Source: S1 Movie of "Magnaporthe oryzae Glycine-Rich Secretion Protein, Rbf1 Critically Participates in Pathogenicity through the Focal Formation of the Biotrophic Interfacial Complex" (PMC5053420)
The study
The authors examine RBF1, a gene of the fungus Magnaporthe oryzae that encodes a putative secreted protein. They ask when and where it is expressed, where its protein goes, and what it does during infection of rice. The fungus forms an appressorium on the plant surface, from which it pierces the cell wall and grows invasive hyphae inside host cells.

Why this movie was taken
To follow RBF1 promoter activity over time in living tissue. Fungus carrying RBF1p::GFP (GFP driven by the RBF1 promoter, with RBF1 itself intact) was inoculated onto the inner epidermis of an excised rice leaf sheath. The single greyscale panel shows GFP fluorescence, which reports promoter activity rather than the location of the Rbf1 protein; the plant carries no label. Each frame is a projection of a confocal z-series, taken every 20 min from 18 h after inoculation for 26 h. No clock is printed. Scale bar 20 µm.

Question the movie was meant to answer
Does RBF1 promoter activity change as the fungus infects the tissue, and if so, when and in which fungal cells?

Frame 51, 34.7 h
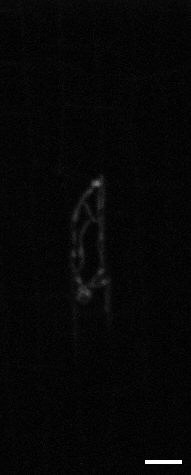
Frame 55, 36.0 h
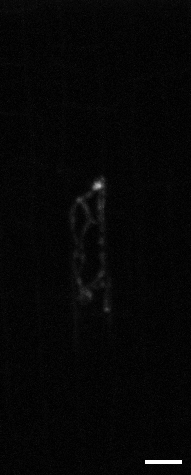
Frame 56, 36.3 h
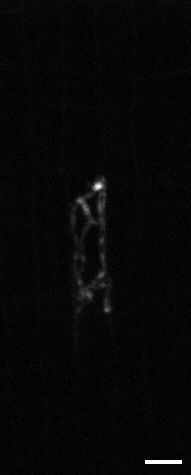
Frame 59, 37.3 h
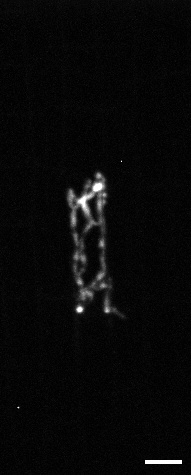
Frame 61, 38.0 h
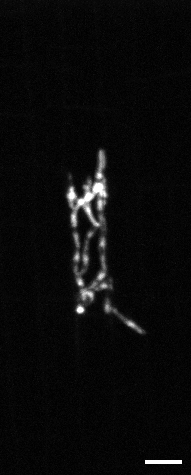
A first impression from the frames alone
RBF1 reporter returns at stalled ends before any crossing hypha is visible. Frames show the knob brightening from 34.7 h and the far-wall corner focus from 35.0 h while the rest of the network still fades. Total reporter then climbs steeply from 36.0-36.3 h, before the first stub past the wall at 37.0 h. Rice wall glow does not rise with it, and redistribution cannot raise the total. Inference: the RBF1 promoter is induced a second time, in preparation for invading the next cells instead of as a result of having entered them. The first induction (18.7-19.0 h) likewise precedes visible hyphae. A two-peak course is known for PWL2, but its order relative to crossing is the point of interest here.

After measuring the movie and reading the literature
Fungal gene switches on before next cell invasion
In one filmed rice blast infection the RBF1 reporter, which had faded while the fungus filled its first plant cell, began a roughly tenfold rise about 40 to 80 minutes before any hypha could be seen leaving that cell, which is what the authors themselves report.

The rice blast fungus fills one rice cell, then crosses into neighbours. The reader noticed that the RBF1 reporter, having faded, came back before any hypha was seen outside the first cell.

What cannot be tested comes first. The files hold one RBF1 movie, no constitutive red reporter, no host marker and no full-depth stack. Cause, purpose and RBF1 specificity are therefore untested.

The observation holds in this one infection. Total reporter fell from about 147,000 at 28.7 h to 41,000 at 35.7 h, nearly doubled between 36.0 and 36.3 h, and reached about 478,000 by 39.3 h. Almost no pixels are saturated at onset, and distant rice walls do not brighten. Aligning frames on the walls showed that the bright ends lie at the end walls of the infected cell.

Timing was checked at three exits. The upper edge of the signal stays at the wall from 33.0 to 36.3 h, shifts by about two pixels at 36.7 h and is clearly beyond at 37.7 h. The lower-right exit is at noise at 37.0 h and strong at 37.3 h; the upper-left follows at 38.3 h. No exit of the three precedes the rise. The knob rises securely from 36.0 h, so its lead is 0.7-1.3 h, shorter than I first judged. Measured from the total at 36.3 h, it could be one frame.

Other results also narrow the claim. The knob's earlier brightening coincides with a second tip meeting the first, then plateaus until 35.7 h, so it need not be induction. The first tip had been at the wall since 33.0-33.3 h, and all 13 measured segments rise by 36.7 h. Wall contact is thus not an immediate trigger; a change in the host cell is possible, but the knob does lead slightly. Projections cover only the outer half of the epidermal cells, so hidden pegs remain possible. The first induction does not prove action before penetration, since Methods say penetration was confirmed before imaging.

In the single PWL2 movie a hypha is outside at 32.5 h without an earlier fade or surge. It is partly saturated.

None of this is new. The paper reports re-induction first in the top hyphal cell 'about to penetrate' neighbours, then spreading, in 16 of 19 movies, with PWL2 later; Fig 1B marks the same knob. A later PWL2 study, with a red control, found its second rise after entry. Only the trace, lead time and delay after wall contact are mine.

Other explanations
1. Unseen pegs in neighbouring or underlying cells trigger the rise (about 35%). For: margin of 1-2 frames; half the cell depth not imaged; PWL2p::GFP in PMC8035637 comes on after entry. Against: 0 of 3 exits visible at onset; exit regions are at noise and later detect hyphae.
2. Whole-network switch caused by a change in the host cell, not wall contact (about 35%, compatible with the main claim). For: tip is at the wall 2.7-3.0 h before the secure rise; 13 of 13 segments rise within about 40 min; host vacuole shrinks and collapses during growth. Against: the knob and the hypha beside it lead by about one frame, and are brightest; spread of GFP through septal pores could also give near synchrony; no host marker.
3. Early knob (34.3-35.7 h) is tip contact, swelling or overlap (about 60% as a contribution). For: timing and plateau. Against: cannot explain the rise of the total from 36.0 h.
4. Gain, focus, saturation or redistribution (under 5%). Against: checks.
5. General rise in fungal protein synthesis (about 20%). For: no red control. Against, weakly: the PWL2 movie shows no surge before its first exit, but it is one different infection, partly saturated.

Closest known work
Nearest: PMC5053420 (source, opened): same movie, order and interpretation. Left as mine: an intensity trace, wall alignment, a lead time of 0.7-1.3 h, and the delay after wall contact, all from one movie.
PMC8035637 (opened, passages): PWL2 promoter with a constitutive red control, two peaks; second rise seen after entry. Differs in gene and in order.
PMC12164592 (opened, passages): PWL2 needs Pmk1 during cell-to-cell movement; different gene, no RBF1 timing.
PMC4694143 (opened, passages): imaging method, host vacuole shrinkage; no RBF1 in the passages read.
PMC10041150 (not opened, search opening only): Rgs1 and effector gene regulation.

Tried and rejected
Gain change and saturation at onset rejected. Alignment on the fungus was unreliable and one script failed; replaced by alignment on walls. The y 206 line as end wall set aside: it spans neighbouring files, whereas tips turn at y about 172. My first lead of 1.0-1.3 h was lowered after the edge test. Knob brightening at 34.3-35.7 h as proof of induction: rejected, since it plateaus and coincides with tip contact. PWL2 as a repeat: opposite order.

